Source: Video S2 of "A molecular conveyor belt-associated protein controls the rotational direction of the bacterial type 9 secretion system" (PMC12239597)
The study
The authors work with Flavobacterium johnsoniae, a rod-shaped bacterium that glides over surfaces. The T9SS is a rotary motor in the cell envelope, thought to drive a cell-surface conveyor belt that carries the adhesin SprB. GldJ is a protein associated with this belt. They combine mutants, tethered-cell assays, motility tracking and molecular dynamics simulations to study how the motor and the belt work together.

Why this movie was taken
It is an example from the tethered-cell assay, with a wild-type cell filmed as the comparison in another video. The cell here is GldJ ΔC8 (strain CJ2443), which lacks the last eight amino acids of GldJ. Cells were sheared through narrow tubing, then attached to glass by an anti-SprB antibody, so that motor activity can be read from movement of the cell body. Single greyscale panel with no fluorescent marker; the exact imaging mode for this assay is not stated. 47 frames, printed clock 0 to 5 s (about 0.1 s per frame). Scale bar 5 µm.

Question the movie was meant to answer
Does the tethered mutant cell body turn, and if so, in which direction and how fast?

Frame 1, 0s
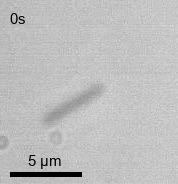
The system is a single rod-shaped *Flavobacterium johnsoniae* cell whose envelope motor should reveal itself by turning the whole cell. From other work, GldL and GldM in the inner membrane form a rotary motor driven by the proton motive force. Its torque is thought to pass across the periplasm to a belt associated with the outer-membrane lipoprotein GldJ, which carries the long adhesin SprB along the cell surface. On a free cell, SprB that grips the substrate turns belt movement into gliding. Here, shearing has probably shortened or removed much of the SprB, and an anti-SprB antibody holds what remains to the glass. With the adhesin fixed, motor torque should swing the body around its anchor. Sheared wild-type cells are known to rotate this way, mostly counterclockwise. The mutant lacks GldJ's last eight residues, and earlier work linked such truncations to defective gliding with secretion largely preserved. The test is whether torque still reaches SprB, and with what sign and speed.

At 0 s the cell is an intact, straight rod nearly 5 µm long, with its long axis oblique in the field and most of its length visible, so it lies roughly along the glass. One frame cannot show rotation or locate the tether; the pole positions now serve as the reference.

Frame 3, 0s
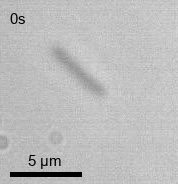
The mutant's motor is already turning the cell. The body swings about one pole, which stays almost in place and so probably lies near the SprB tether, while the opposite pole sweeps through roughly 70° in two steps of similar size. As displayed the turn is clockwise, opposite to the mostly counterclockwise rotation reported for sheared wild-type cells. At about 0.1 s per frame this is close to one revolution per second.

Thermal wobble of a rod this long pivoting at its end should be only several degrees per frame, so two large steps in the same direction point to driven rotation. Torque evidently still reaches SprB without GldJ's last eight residues. Because the rod keeps nearly its full length, it is sweeping roughly parallel to the glass. The reversed sign may mean that the truncation changes how the motor couples to the belt, but a fifth of a turn does not yet show that the direction is sustained.

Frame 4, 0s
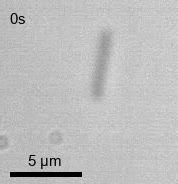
The motor keeps driving the mutant cell in the same direction. The long arm of the body swings about 55° further clockwise as displayed, so the accumulated turn is now roughly a third of a revolution with no reversal. Thermal wandering would be unlikely to keep this sign over such large angles, so this strengthens the case for sustained torque on SprB.

The successive positions of the rod cross about half a micrometre inside the nearly fixed pole, and that pole's short stub moves slightly the opposite way. The tether is therefore probably just short of the pole rather than at its tip. The projected length stays near 4.8 µm, so the body is still sweeping almost parallel to the glass.

The printed clock gives nine frames per second, so this step runs at about 1.4 revolutions per second, faster than the earlier steps. Uneven drag near the glass or a twisting, elastic tether could produce that variation without any change in the motor itself.

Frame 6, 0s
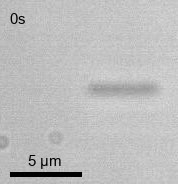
The mutant's motor keeps turning the cell the same way. The body swings a further 80° clockwise as displayed, first by nearly 50° and then by just over 30°, taking the total past half a turn without a reversal. Drifting fluid would tend to align a tethered rod with the flow rather than keep carrying it around, so continued torque on SprB is the better explanation.

Averaged over the movie so far, the cell turns at just over 1 revolution per second. The faster step in the previous note was therefore probably a brief fluctuation, perhaps from drag near the glass or tether compliance, rather than acceleration of the motor.

The short stub again swings opposite to the long arm around a point about half a micrometre inside the pole, so the same anchor still appears to hold. The study's wild-type tethered cell turns counterclockwise as displayed. The reversal therefore holds on screen, though it rests on one cell of each strain.

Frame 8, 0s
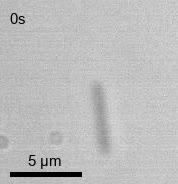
The mutant's motor carries the body another 80–85° clockwise as displayed, in steps of just over 35° and then nearly 50°. The accumulated turn is now roughly four-fifths of a revolution without a pause or reversal, at a mean just over 1 revolution per second. The study's wild-type tethered cell, a rod of similar length, turns the other way at about 1.9 per second. Losing GldJ's last eight residues therefore does not stop torque from reaching SprB, but this cell is slower than that control as well as reversed. One cell of each strain cannot show whether the mutation or the individual tether sets the speed.

The pivot remains just over half a micrometre inside the near pole, and the body keeps its projected length, so one firm anchor still explains the motion.

The uneven steps continue. Elastic tether twist, changing drag near the glass or brief surface contact could each produce them; slowing at the same orientations on later turns would favour surface contact or an uneven tether.

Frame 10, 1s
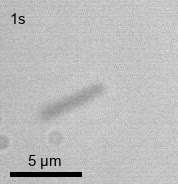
The mutant's motor has now taken the cell through about one full turn in the same direction. The long arm swings another 70–75° clockwise as displayed, by about 30° and then just over 40°, so the steps add up to roughly 360° in nine frames. That is a mean of about 1.05 revolutions per second, with no reversal.

The pivot still lies just over half a micrometre inside the near pole, which tells us how the motor's output is being used. On intact gliding cells, SprB travels along the surface at roughly 2 µm/s. If the belt were carrying the anchored SprB like that here, the anchor would have shifted a large fraction of the body length by now. The attachment point instead turns in place, probably because shearing left SprB too short or too constrained to be carried along.

One turn does not rule out release of stored twist in the tether; repeated turns at this speed would.

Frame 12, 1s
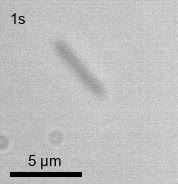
The mutant's motor has started a second turn in the same direction. The long arm swings about 74° further clockwise as displayed, in near-equal steps of roughly 36° and 39°, bringing the total to about 1.2 revolutions. The mean rate is close to 1 revolution per second.

By the running total, this is the arc the cell swept at the start, again just over 70° in two similar steps. A twisted tether unwinding should slow as its torque runs down, so the matching pace favours continuous torque from the motor, though a fifth of a second lap is not yet decisive.

The successive body axes cross at one point about half a micrometre inside the near pole, and the projected length is unchanged. Within measurement error, the anchored SprB is therefore still turning in place rather than being carried along the belt.

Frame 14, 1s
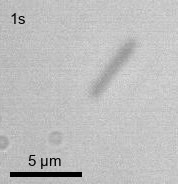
The mutant's motor keeps turning the body clockwise as displayed, by about 78° in two near-equal steps of roughly 40° and 38°. The running total is now about 1.4 revolutions at a mean close to 1 per second.

This is approximately the arc covered fastest on the first lap, by a step of about 55° and then nearly 50°, yet the cell now crosses it at only about 40° per frame. The earlier burst was therefore probably a transient fluctuation, such as a change in drag or slack in the tether, rather than a fixed effect of orientation. That weakens both the uneven tether and the repeated surface-contact explanations, although this is one comparison on an approximate total.

The short stub again crosses opposite to the long arm, around a point about half a micrometre inside the near pole. The same SprB attachment thus still transmits steady torque, with no sign of the gradual slowing expected from stored twist unwinding.

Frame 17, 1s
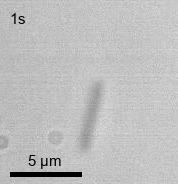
The mutant's motor not only keeps its direction but drives the body faster. The long arm swings about 155° clockwise as displayed, in steps of roughly 39°, 55° and 62°, bringing the total to nearly 1.9 revolutions. This stretch runs at about 1.3 revolutions per second, while the movie average stays just over 1.

Speeding up after nearly two turns is the opposite of what stored twist running down would give, so continuous torque on SprB is now much the better explanation. Part of this arc was crossed at only 30–37° per step on the first lap, so orientation alone does not set the pace. Thermal noise is probably too small to explain the burst, since it should add only a few degrees per frame. Changing drag, loose tether compliance or real variation in motor output remain possible.

The body axes still cross about half a micrometre inside the near pole, so the anchor has held through the burst.

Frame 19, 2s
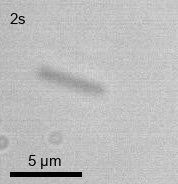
The mutant's motor carries the cell past two full turns, still clockwise as displayed. The body swings about 95° further, by roughly 35° and then 60°, for a total near 2.1 revolutions. The mean over the movie remains about 1.1 revolutions per second. Torque has therefore reached the anchored SprB for two laps with no visible reversal or sustained decline, as expected from a continuously powered motor rather than stored twist.

The burst in the previous note did not persist smoothly: the pace dropped from about 62° to 35° per frame, then recovered. The first lap also had a short step of about 28° just before this orientation, so an orientation-dependent resistance in the tether or at the glass is possible again. The evidence is thin, because the arc as a whole went faster this time. The far pole also passed over the edge of the small round object in its path without displacing it.

The axes cross about half a micrometre inside the near pole, so the attachment still turns in place.

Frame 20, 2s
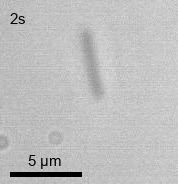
The mutant's motor is still turning the cell clockwise as displayed, and the faster pace continues. The long arm swings about 60° further, bringing the total to 2.3 revolutions, a step of about 1.5 revolutions per second. Four of the last five steps have been roughly 55–62°, against about 40° on average over the first lap, so the single slow step between them was an interruption rather than the end of the fast spell.

The second lap crossed this same arc at only 36–40° per step, and the first took part of it at 37°, so a fixed resistance at some orientations cannot account for the overall speed-up. The near pole's stub still swings opposite the long arm about half a micrometre from the tip, and the projected length is unchanged, so neither a shifted anchor nor strong tilting explains it. Lower drag from a slightly larger gap to the glass, a looser SprB tether, or higher motor output all remain possible; position alone cannot separate them.

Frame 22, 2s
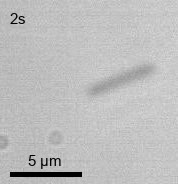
The mutant's motor keeps its direction, but the fast spell has ended. The long arm swings about 80° further clockwise as displayed, first by about 47° and then by only about 34°, bringing the total to roughly 2.5 revolutions at a mean just under 1.1 per second. The last step is back toward the slow end of the first-lap range.

This rise and fall within about 0.7 s argues against a one-way change, such as a permanently loosened SprB tether. Reversible changes fit better, perhaps a shifting gap to the glass, elastic give in the tether or variable motor output. Orientation is still not a good predictor, since by the running total the second lap crossed this arc at an even 38–40° per step.

The successive axes still cross about half a micrometre inside the near pole and the projected length is unchanged, so the same attachment has transmitted torque throughout.

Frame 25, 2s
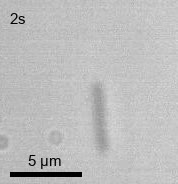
The mutant's rotation nearly stops for one frame, then resumes in the same direction. The long arm moves only about 5° clockwise as displayed, little more than thermal wobble, before swinging nearly 50° and then about 54°. The total is now roughly 2.8 revolutions at a mean near 1.1 per second.

At this scale inertia is negligible, so the body stops as soon as net torque on it disappears. The pause, if not an unevenly timed frame, could be a brief motor stall or momentary sticking to the glass. Earlier laps crossed this orientation at about 35–40° per step, which argues against a fixed obstacle. Had the motor kept winding an elastic tether while the body was stuck, a catch-up jump might follow; the next steps are brisk but no faster than before, so this remains unresolved.

The axes still cross about 0.4 µm inside the near pole, so the SprB anchor survived the pause, with no visible reversal.

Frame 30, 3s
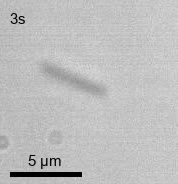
The mutant's rotation falters for about a third of a second, then recovers without reversing. The body creeps clockwise as displayed by about 9°, 8° and 18° per frame, then swings nearly 50° and about 35°. The total is now just over 3.1 revolutions, at a mean of about 1 per second. Three slow steps in one direction, the last well above thermal wobble, mean that torque had not vanished and the cell was not free.

The turning point itself gives way during the creep. The body near the anchor shifts sideways, opposite to the sweep of the long arm, by about 0.17 and then 0.26 µm, and falls nearly back into line as rotation recovers. A motor that simply lost drive would not be expected to push the pole aside. The shift fits better if something briefly held the outer part of the body, probably the glass, while torque kept loading a compliant SprB tether. A brief second attachment would also fit.

The small round object cannot have started the slowing, because the body had not yet reached it, though the far pole comes right beside it at the third slow step. No oversized catch-up jump follows, so little twist seems to have been stored.

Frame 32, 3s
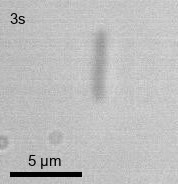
The mutant's motor has settled back to its usual pace, with the body swinging about 70° clockwise as displayed in steps of roughly 30° and 40°. The total is now about 3.3 revolutions, still averaging about 1 per second. The second lap crossed this arc at a similar 36–40° per step, whereas the first lap took most of it in its fastest step, about 56°, and the third at about 60°. The cell has therefore returned to its ordinary pace after both the burst and the slowdown, without reversing, and the changing speed at this orientation again shows that orientation alone does not set it.

Such full recovery argues against lasting damage to the motor or its link to SprB. It fits a temporary change in drag or tether constraint best, since the pole that shifted during the creep is now back in line. A failing proton motive force would probably not recover so quickly or completely.

The axes cross just over half a micrometre inside the near pole, and the projected length is unchanged, so the same anchor still appears to carry the torque.

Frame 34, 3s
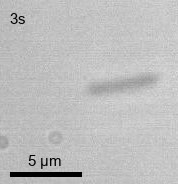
The mutant's motor keeps its recovered pace, swinging the body about 77° clockwise as displayed in steps of roughly 34° and 43°. The total is now just under 3.6 revolutions. The second step crosses the orientation where the cell paused for a frame one lap earlier, without hesitating. That pause was therefore probably a transient event, such as a motor stall or chance contact with the glass, rather than a fixed obstacle or a kink in the SprB tether.

At this scale a steady speed means motor torque is balanced by drag. For a rod this long turning about one end near glass, my rough estimate is 1,000–3,000 pN·nm, of the same order as a flagellar motor and far above thermal energy (about 4 pN·nm). GldJ without its last eight residues therefore still allows a large torque to reach SprB.

The body axes cross at one point, about 0.6–0.7 µm inside the near pole, the same distance as at these orientations on earlier laps. The anchored SprB is still turning in place.

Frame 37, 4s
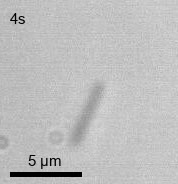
The mutant's motor sustains its drive through the arc where the cell faltered a lap earlier. The body swings about 124° further clockwise as displayed, in steps of roughly 36°, 47° and 41°. That brings the total to 3.9 revolutions, at a mean of about 1 per second.

The last step covers most of the arc in which the cell crept on the previous lap. What then took three slow steps of about 9°, 8° and 18° is now crossed in one, and the near pole stays in line instead of being pushed aside. A fixed patch of resistance on the glass or in the tether should have acted again, so the creep was probably a transient event such as momentary sticking of the body, although one lap is a limited test.

The body axes cross at nearly one point, about half a micrometre inside the near pole, so the anchored SprB still turns in place rather than travelling along the belt.

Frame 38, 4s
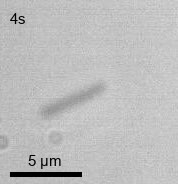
The mutant's motor completes a fourth turn with a step of about 42° clockwise as displayed. The total is now 4.0 revolutions, still averaging roughly 1 per second. The step starts within the last few degrees of the arc where the cell crept one lap ago and carries on at the ordinary pace, so the creep has not recurred anywhere along it.

Both slow episodes have therefore failed to repeat at their own orientations, which weakens fixed surface resistance as their cause. Momentary sticking of the body to the glass fits the creep, when the near pole was pushed aside; a short lapse in drive, for example GldLM briefly losing its grip on the periplasmic ring, remains a guess for the one-frame pause. The far pole also passes the small round object without visible slowing or displacing it.

The two axes cross about half a micrometre inside the near pole and the rod keeps its length, so the same SprB anchor still turns in place.

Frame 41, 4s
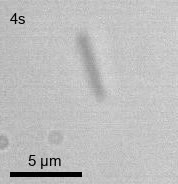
The mutant's motor is well into a fifth lap without reversing, at a slightly gentler pace. The long arm swings about 97° clockwise as displayed, in steps of roughly 30°, 31° and 36°, for a total near 4.3 revolutions at a mean of about 1 per second. Steps just before were 41–47°, so this is a modest dip, not another stall.

The notable feature is the constant sign. The study's wild-type tethered cell holds the opposite sign just as firmly, counterclockwise as displayed through more than ten turns. In these two cells, losing GldJ's last eight residues thus goes with steady reversed rotation, not with flipping back and forth. In flagellar motors, unidirectional stators can drive either direction because the rotor changes shape and meets them on opposite sides. GldJ's C-terminus might similarly influence how GldLM engages its periplasmic ring, but that is a guess this movie cannot test.

The axes cross roughly 0.5–0.7 µm inside the near pole, consistent with the same SprB anchor.

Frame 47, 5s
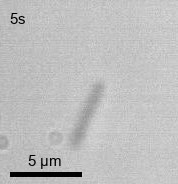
The mutant's motor sustains its torque to the end of the recording. The long arm swings about 220° clockwise as displayed in six steps, averaging 37° per frame, or about 0.9 revolutions per second. The total is now 4.9 turns with no visible reversal. The body again crosses the orientation of the earlier pause without stopping, further support for a transient event there.

A short step of about 26° is followed at once by one of about 51°, and together they match the usual pace. This pair fits brief winding and release of an elastic SprB tether, or uneven frame timing, better than a change in motor drive.

Sampling could disguise fast opposite rotation as clockwise steps, but that would need about 8 revolutions per second, far above the usual rate. The small steps during the pause and the creep keep the same sign. The pivot stays roughly 0.5–0.75 µm inside the near pole.

So in this cell, GldJ's last eight residues are not needed for torque to reach SprB. They probably help set its direction, since the study's wild-type cell turns counterclockwise as displayed.

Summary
In *F. johnsoniae*, the proton-driven GldLM motor is thought to pass torque across the periplasm to a GldJ-associated belt that carries SprB. Here an antibody holds SprB to the glass, so torque on SprB turns the cell body instead of producing gliding. The GldJ ΔC8 cell swept clockwise as displayed from 0 to 5 s, pivoting about half a micrometre inside one pole. It made 4.9 turns without a visible reversal, averaging just under 1 revolution per second.

The first lap took about 1 s. From about 1.6 to 2.2 s the body turned faster, up to about 60° per frame. Within the 2 s label it almost stopped for one frame and then recovered. Just before the 3 s label it crept for about a third of a second, while the body near the anchor was pushed sideways by up to a quarter of a micrometre, and then it returned to mostly 30–50° steps. Neither slow episode recurred at its own orientation on the next lap. Torque reached SprB through nearly all of the recording, with brief variations in motor drive or resistance.

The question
Yes, the tethered mutant body turns: clockwise as displayed, at about 0.96 revolutions per second on the printed clock. The movie shows this clearly for one cell. The earliest steps set the direction, and the repeated laps through to the 5 s frames show that it is sustained. Single widely spaced frames cannot show direction by themselves; the 0.11 s steps can, because nearly all are 30–60° with the same sign.

The movie alone only partly answers what the truncation does. The study's wild-type tethered cell turns counterclockwise as displayed, without reversing, at about 1.9 revolutions per second, so this ΔC8 cell is reversed and about half as fast. One cell of each strain cannot show how general the reversal is, or whether the speed difference comes from the mutation or from the individual tether. The speed assumes evenly spaced frames.

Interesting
1. The rotation speeds up, stalls and recovers without changing sign. The sideways shift of the near pole during the creep suggests that the body stuck briefly to the glass while torque continued; for the one-frame pause, a lapse in GldLM's grip on the periplasmic ring is equally possible. I am confident of the fluctuations and the shift but not of their cause. Faster imaging of a small bead on SprB, away from the glass, would separate the two.

2. The anchored SprB turns in place near one pole and is not carried along the cell. The wild-type tethered cell also turns about a fixed point, so this need not be an effect of ΔC8; shearing may have left SprB too short for transport in both. In the study's movie of labelled SprB, a focus on an elongated ΔC8 cell still shifts slowly relative to one pole, by roughly 7 µm in 15 s, though that pole is faint. Tracking many labelled SprB foci on sheared and unsheared cells of both strains would test whether rotation and belt travel are uncoupled.

3. Turning so long a rod takes roughly 1,000–3,000 pN·nm by my estimate, comparable to a flagellar motor. The truncated GldJ thus still permits high torque. I am moderately sure of the magnitude, because drag near glass is uncertain. Measuring speed against viscosity and cell length, with a proton uncoupler as control, would refine it.

